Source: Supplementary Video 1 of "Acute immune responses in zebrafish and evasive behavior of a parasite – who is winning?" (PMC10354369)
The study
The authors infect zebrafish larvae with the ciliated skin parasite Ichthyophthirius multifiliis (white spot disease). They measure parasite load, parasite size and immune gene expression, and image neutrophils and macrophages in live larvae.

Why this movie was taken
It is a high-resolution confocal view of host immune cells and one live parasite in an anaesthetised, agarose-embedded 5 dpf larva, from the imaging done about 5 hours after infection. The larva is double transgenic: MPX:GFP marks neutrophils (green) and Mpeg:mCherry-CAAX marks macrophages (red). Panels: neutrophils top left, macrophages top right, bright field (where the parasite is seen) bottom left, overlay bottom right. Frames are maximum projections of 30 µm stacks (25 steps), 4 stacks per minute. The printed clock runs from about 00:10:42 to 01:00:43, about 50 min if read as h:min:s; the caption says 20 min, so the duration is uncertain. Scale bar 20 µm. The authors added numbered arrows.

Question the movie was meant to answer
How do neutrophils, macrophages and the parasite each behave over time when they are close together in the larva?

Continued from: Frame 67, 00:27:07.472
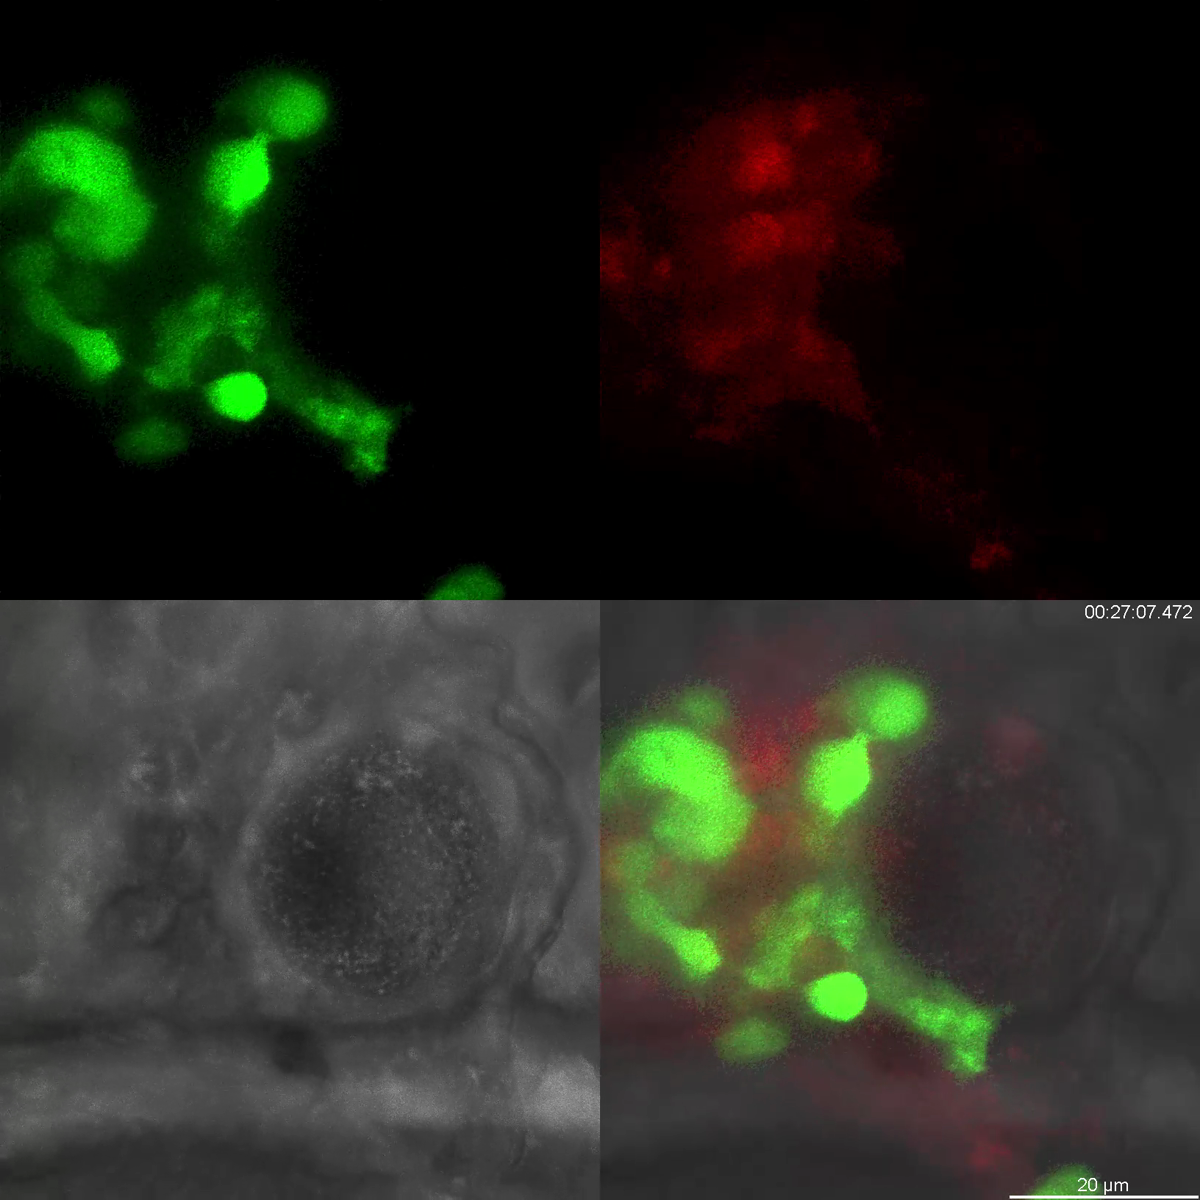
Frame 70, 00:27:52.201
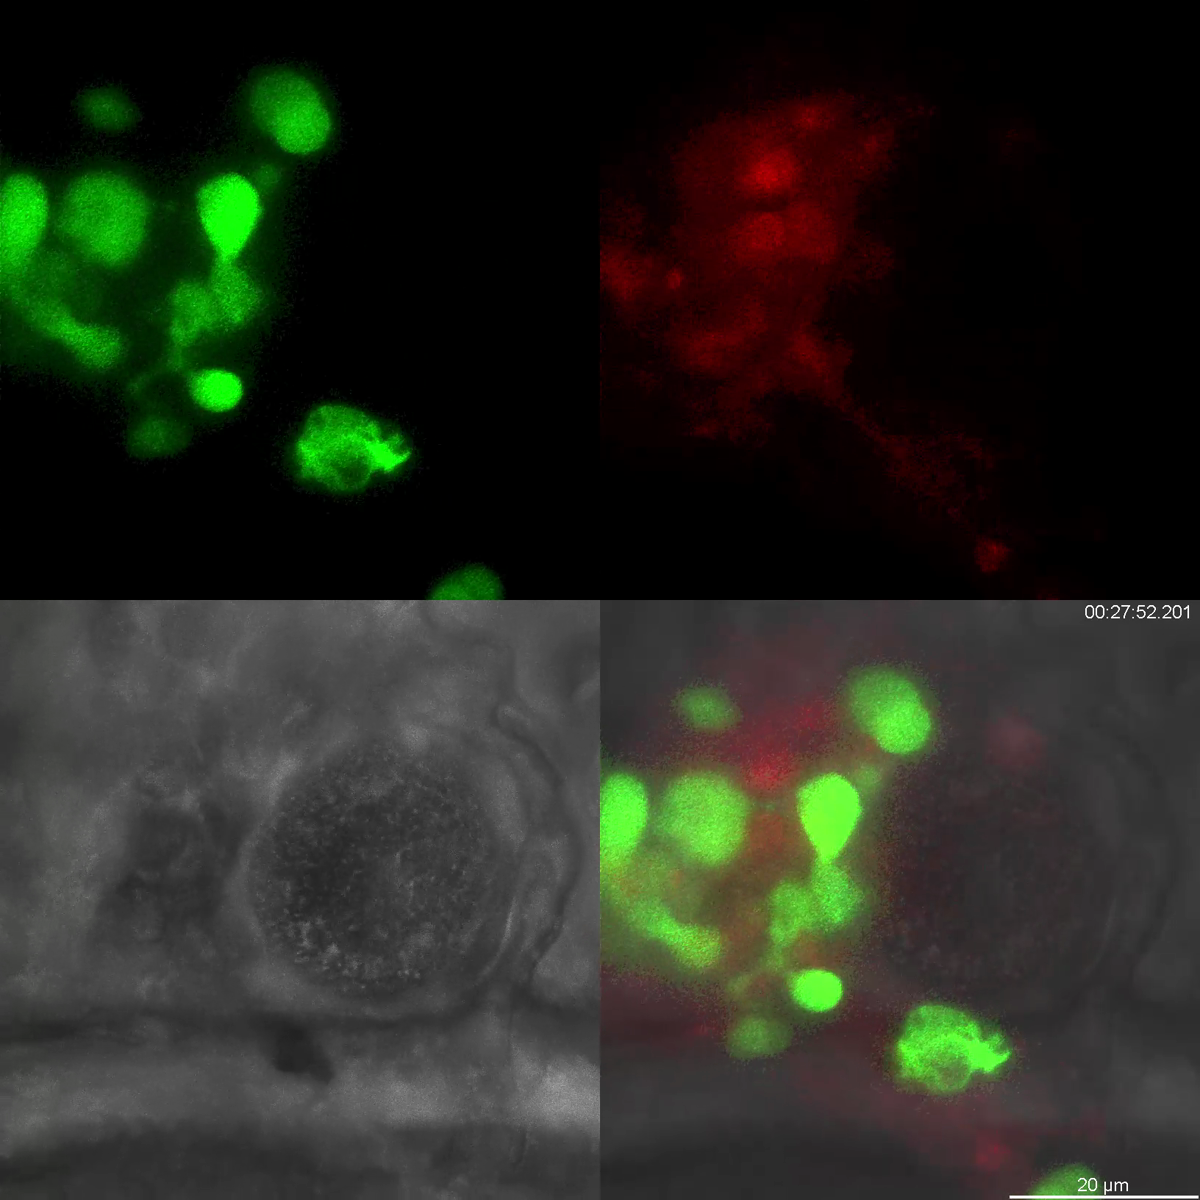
A neutrophil now breaks free of the crowd just below the parasite. Its stalk thins out within about 15 seconds, and its rear then draws in until a gap of about 6 µm separates it from the neighbouring ball-shaped neutrophil. It ends as a compact body about 12 µm wide, with bright folds and a ragged edge, probably actin-driven ruffles formed as the rear contracts. Its dark pocket could be a vacuole, the nucleus or a fold. That size suggests a whole cell, so the shed-piece idea weakens. The dim material staying in the crowd is probably another neutrophil, not its second arm as I suggested.

The bright border neutrophil flips its taper from the upper neighbour to the dim lobes below, suggesting repolarisation, and the curled pair separates.

The Mpeg:mCherry wedge narrows into a faint strand running past the freed neutrophil toward the lower fragment. This suggests a macrophage extending a long process, though depth shifts could contribute. The parasite remains intact, its granules rearranging.

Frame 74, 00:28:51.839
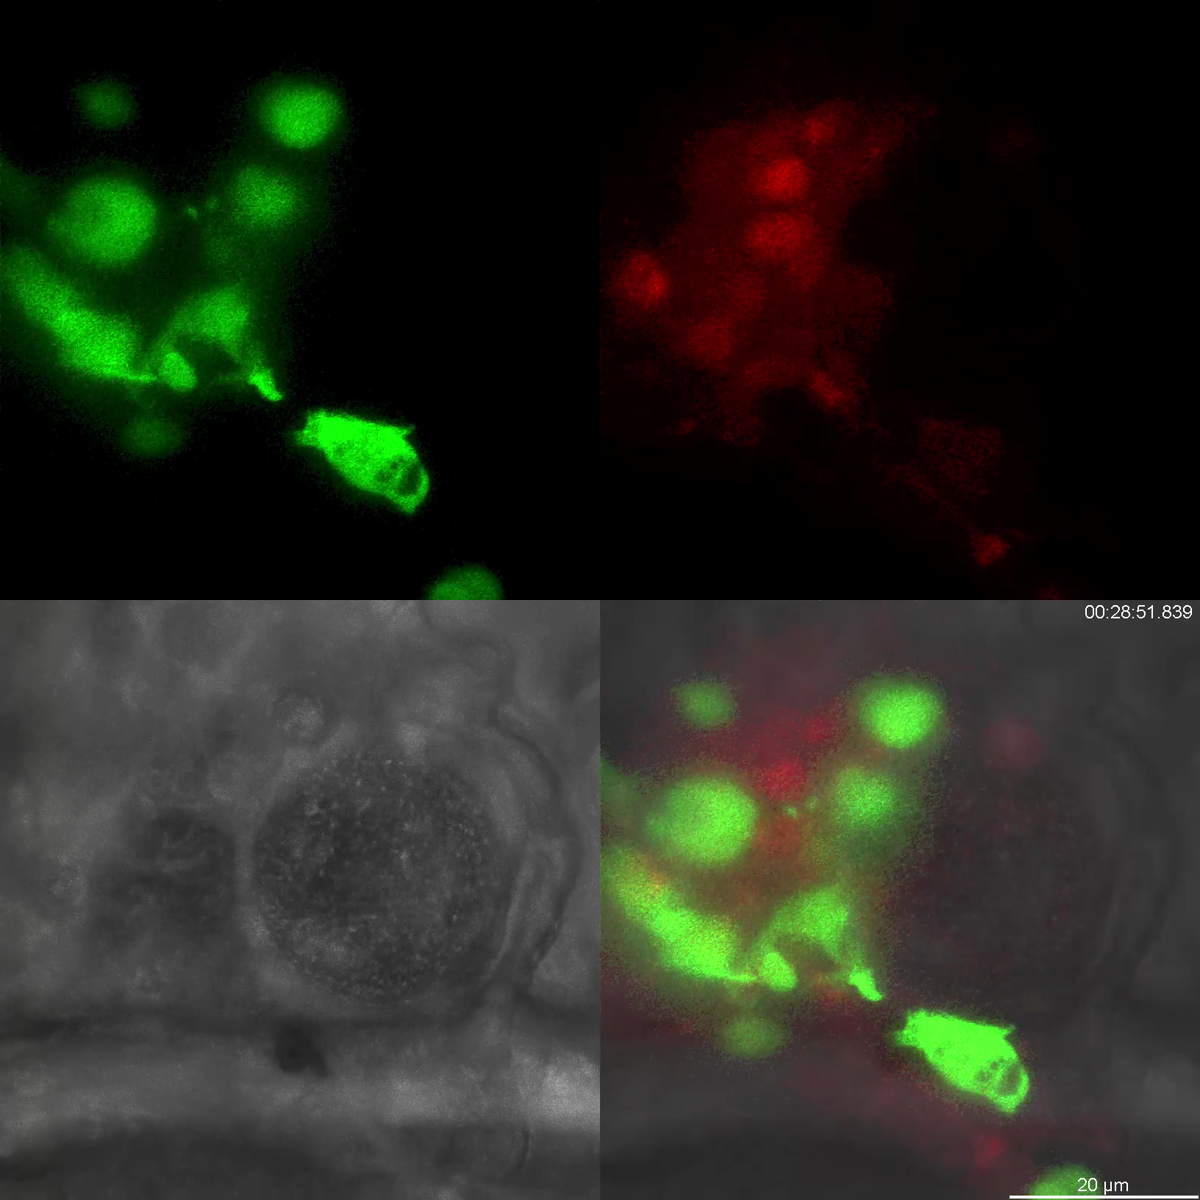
The freed neutrophil is rebuilding its front rather than migrating far. Within 15 seconds it pushes out a thin, dim lamella on the side away from the crowd. The lamella sweeps into a crescent, then thickens and draws in as ruffles flare elsewhere. The cell ends stretched to about 17 µm, though its body has moved only a few micrometres. Sharp-rimmed pockets now lie where the lamella curled, suggesting trapped fluid, vacuoles or folds. A nucleus is less likely, since free GFP usually enters it.

In the crowd, the ball-shaped neutrophil backs in about 5 µm, while a dim, arching neighbour extends an arm that brightens at its tip and halves the gap to the freed cell, possibly responding to it. The bright border neutrophil loses its downward taper, rounds up and dims, probably leaving the imaged depth.

Mpeg:mCherry macrophages stay anchored as their strand fades. Its patch overlaps the freed neutrophil, so GFP bleed-through may have contributed to the macrophage process I proposed. The parasite remains intact, its granules shifting.

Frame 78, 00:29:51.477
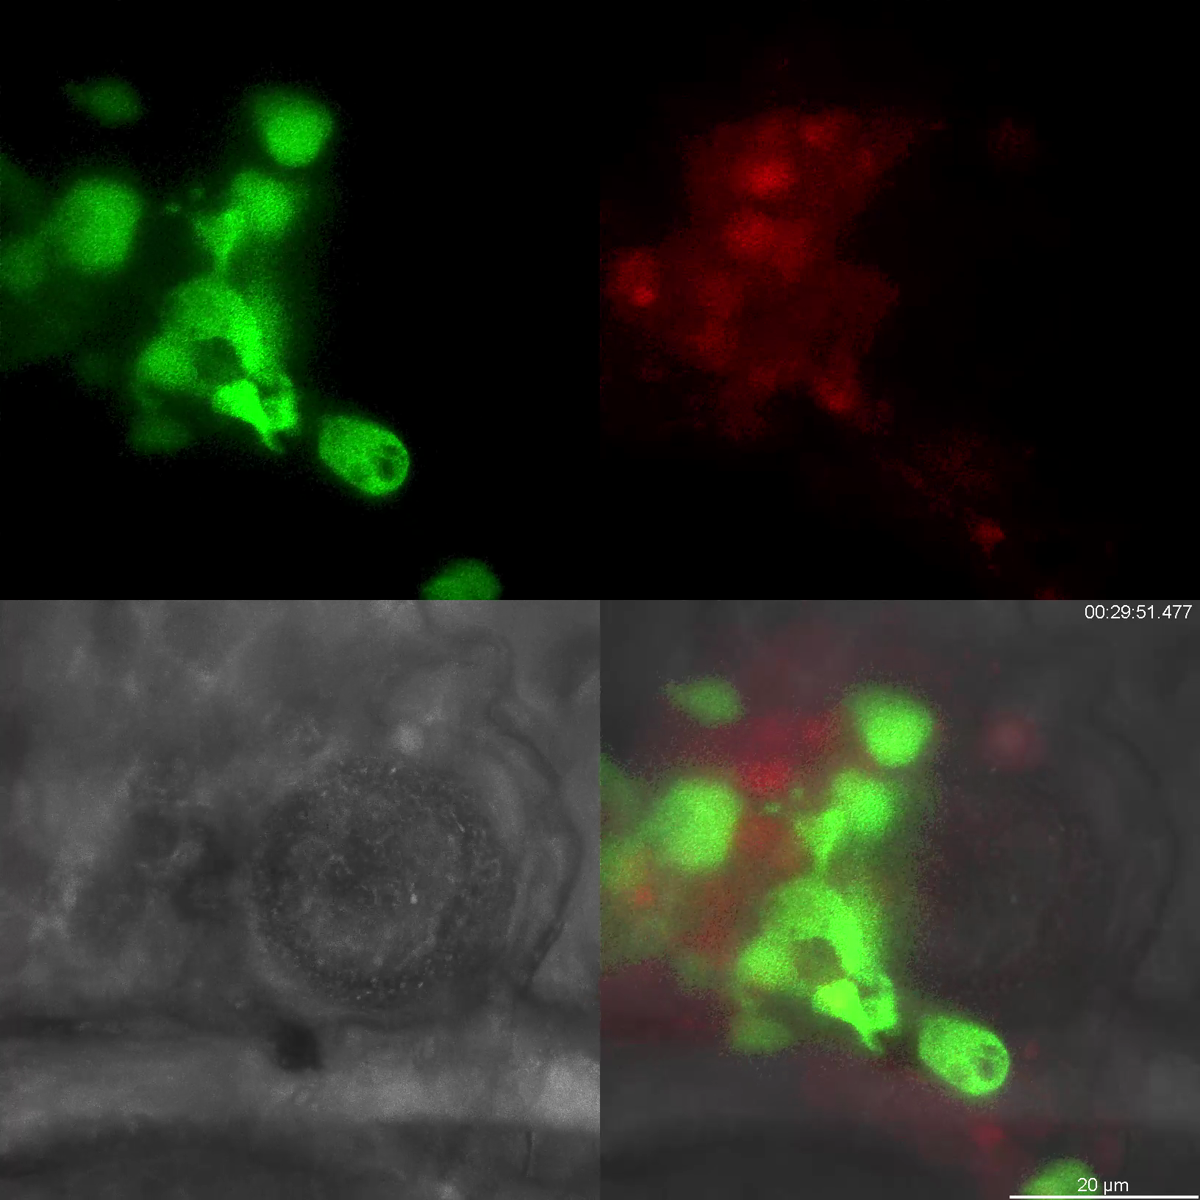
The crowd's neutrophils are shifting cell body back toward the parasite's lower margin, while the freed cell withdraws its front. The elongated MPX:GFP neutrophil draws its rear in about 14 µm within a minute. As its body shrinks and dims, the arm reaching toward the freed cell swells and brightens, suggesting contents squeezed forward around an unlabelled gap. The arm I assigned to the arching neighbour may therefore belong to this cell, although overlap prevents certainty. It nearly touches the freed cell, then pulls back and forks.

The freed neutrophil loses its ruffles and shortens from about 17 to 11 µm. Its pockets persist in the smooth body, which favours vacuoles, perhaps swallowed fluid, over folds. Higher on the border, another neutrophil extends a process toward the crowd.

Mpeg:mCherry macrophages stay anchored; their patch fades with the overlapping neutrophil, supporting bleed-through. The parasite's granules look ringed, but nearby tissue also changes focus; its outline remains intact.

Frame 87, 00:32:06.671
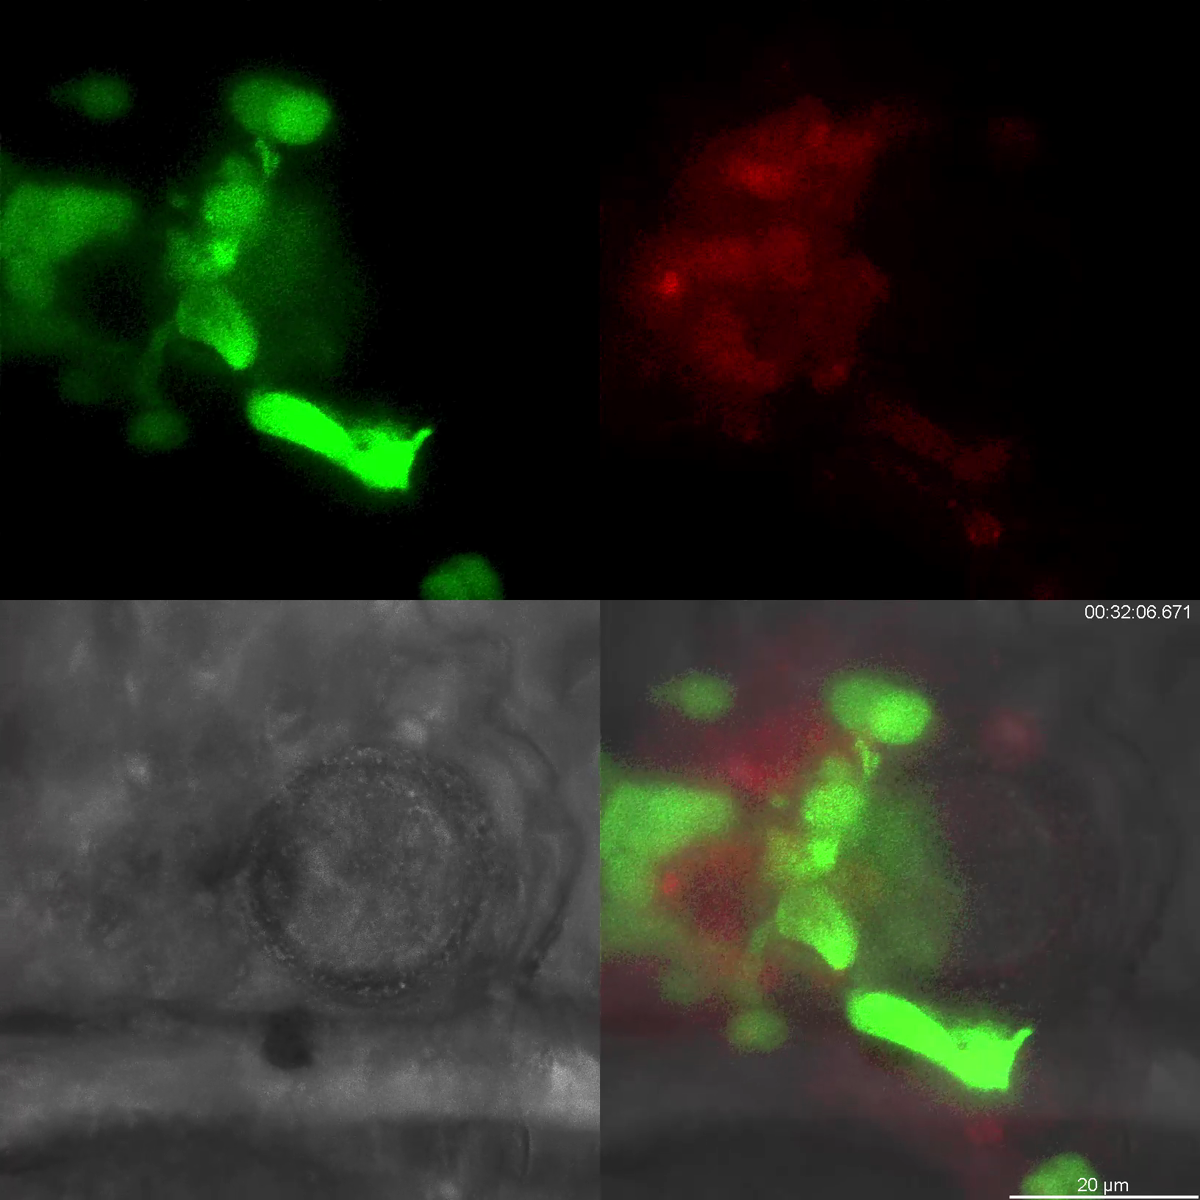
A brightly labelled MPX:GFP neutrophil has pushed out of the crowd and met the freed neutrophil. Its front advances about 6 µm in 45 seconds until it overlaps the pocketed body, which survives briefly as a thin-rimmed cap and then can no longer be told apart. The front turns ragged and the rear slips free of the crowd, leaving one bright, 20 µm structure with a flared, spiked front. The freed body may be engulfed, hidden beneath the newcomer, or rejoined as a piece of the same cell. My dismissal of the shed-piece idea was therefore too firm.

A broad, dim MPX:GFP sheet now spreads over the parasite's near side, probably a neutrophil at another depth. The upper neutrophil becomes two-lobed, and a deeper one broadens.

Mpeg:mCherry macrophages stay anchored; their returning strand overlaps the bright neutrophil, again suggesting bleed-through. The parasite's granules rearrange within an intact outline, with focus changes contributing.

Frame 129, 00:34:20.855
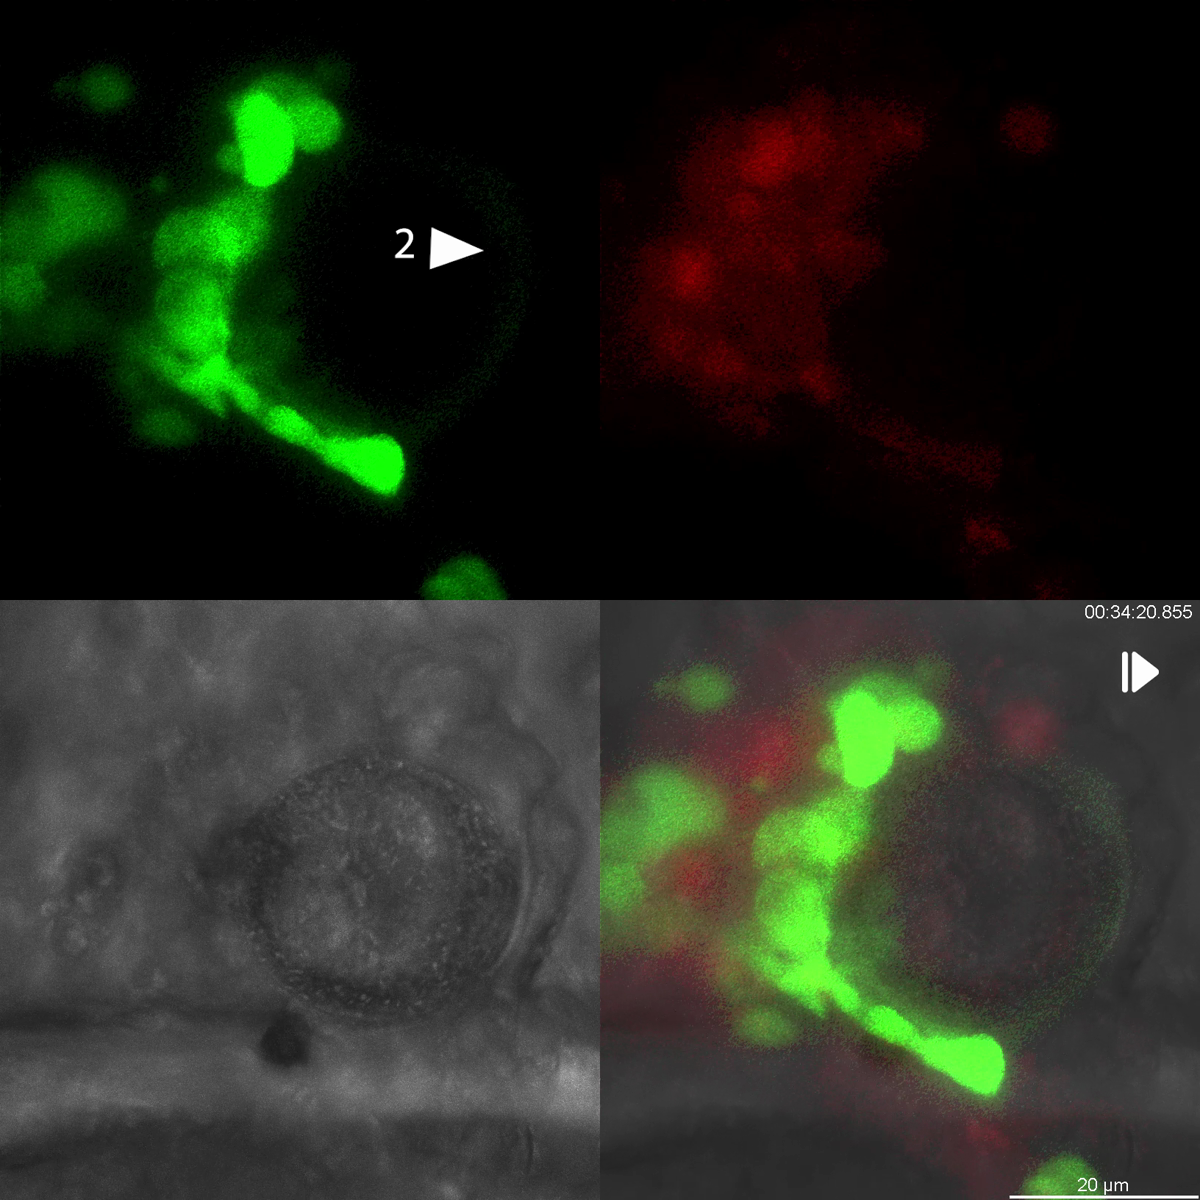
MPX:GFP material now reaches the parasite's far side without any whole neutrophil crawling there. At 32:51, small specks, marked by the authors, dot its upper and far margins. By 33:06 they have largely gone, but a faint rim, absent until the specks appear, strengthens about fivefold along most of the far border by 34:20. Neutrophils may be shedding fragments or leaking GFP into the narrow pocket, where beating cilia and turning could carry and smear it; in other zebrafish swarms, neutrophils release cytoplasmic fragments (PMC8298094). A very thin neutrophil sheet remains possible. Scattered light is a weak explanation because the neutrophils' overall signal rises by only about a sixth, and GFP alone cannot show extracellular traps.

The bright neutrophil below shortens from about 20 to 15 µm in 45 seconds, then draws out a tail. A thin-rimmed cap beside it reappears, so complete engulfment of the freed body looks less likely. Beaded strands then link it to the crowd, about 22 µm overall, possibly from more than one cell.

The dim sheet over the parasite's near side largely retreats as border neutrophils form a brighter column. Mpeg:mCherry macrophages stay anchored, and the parasite remains intact, its granules shifting.

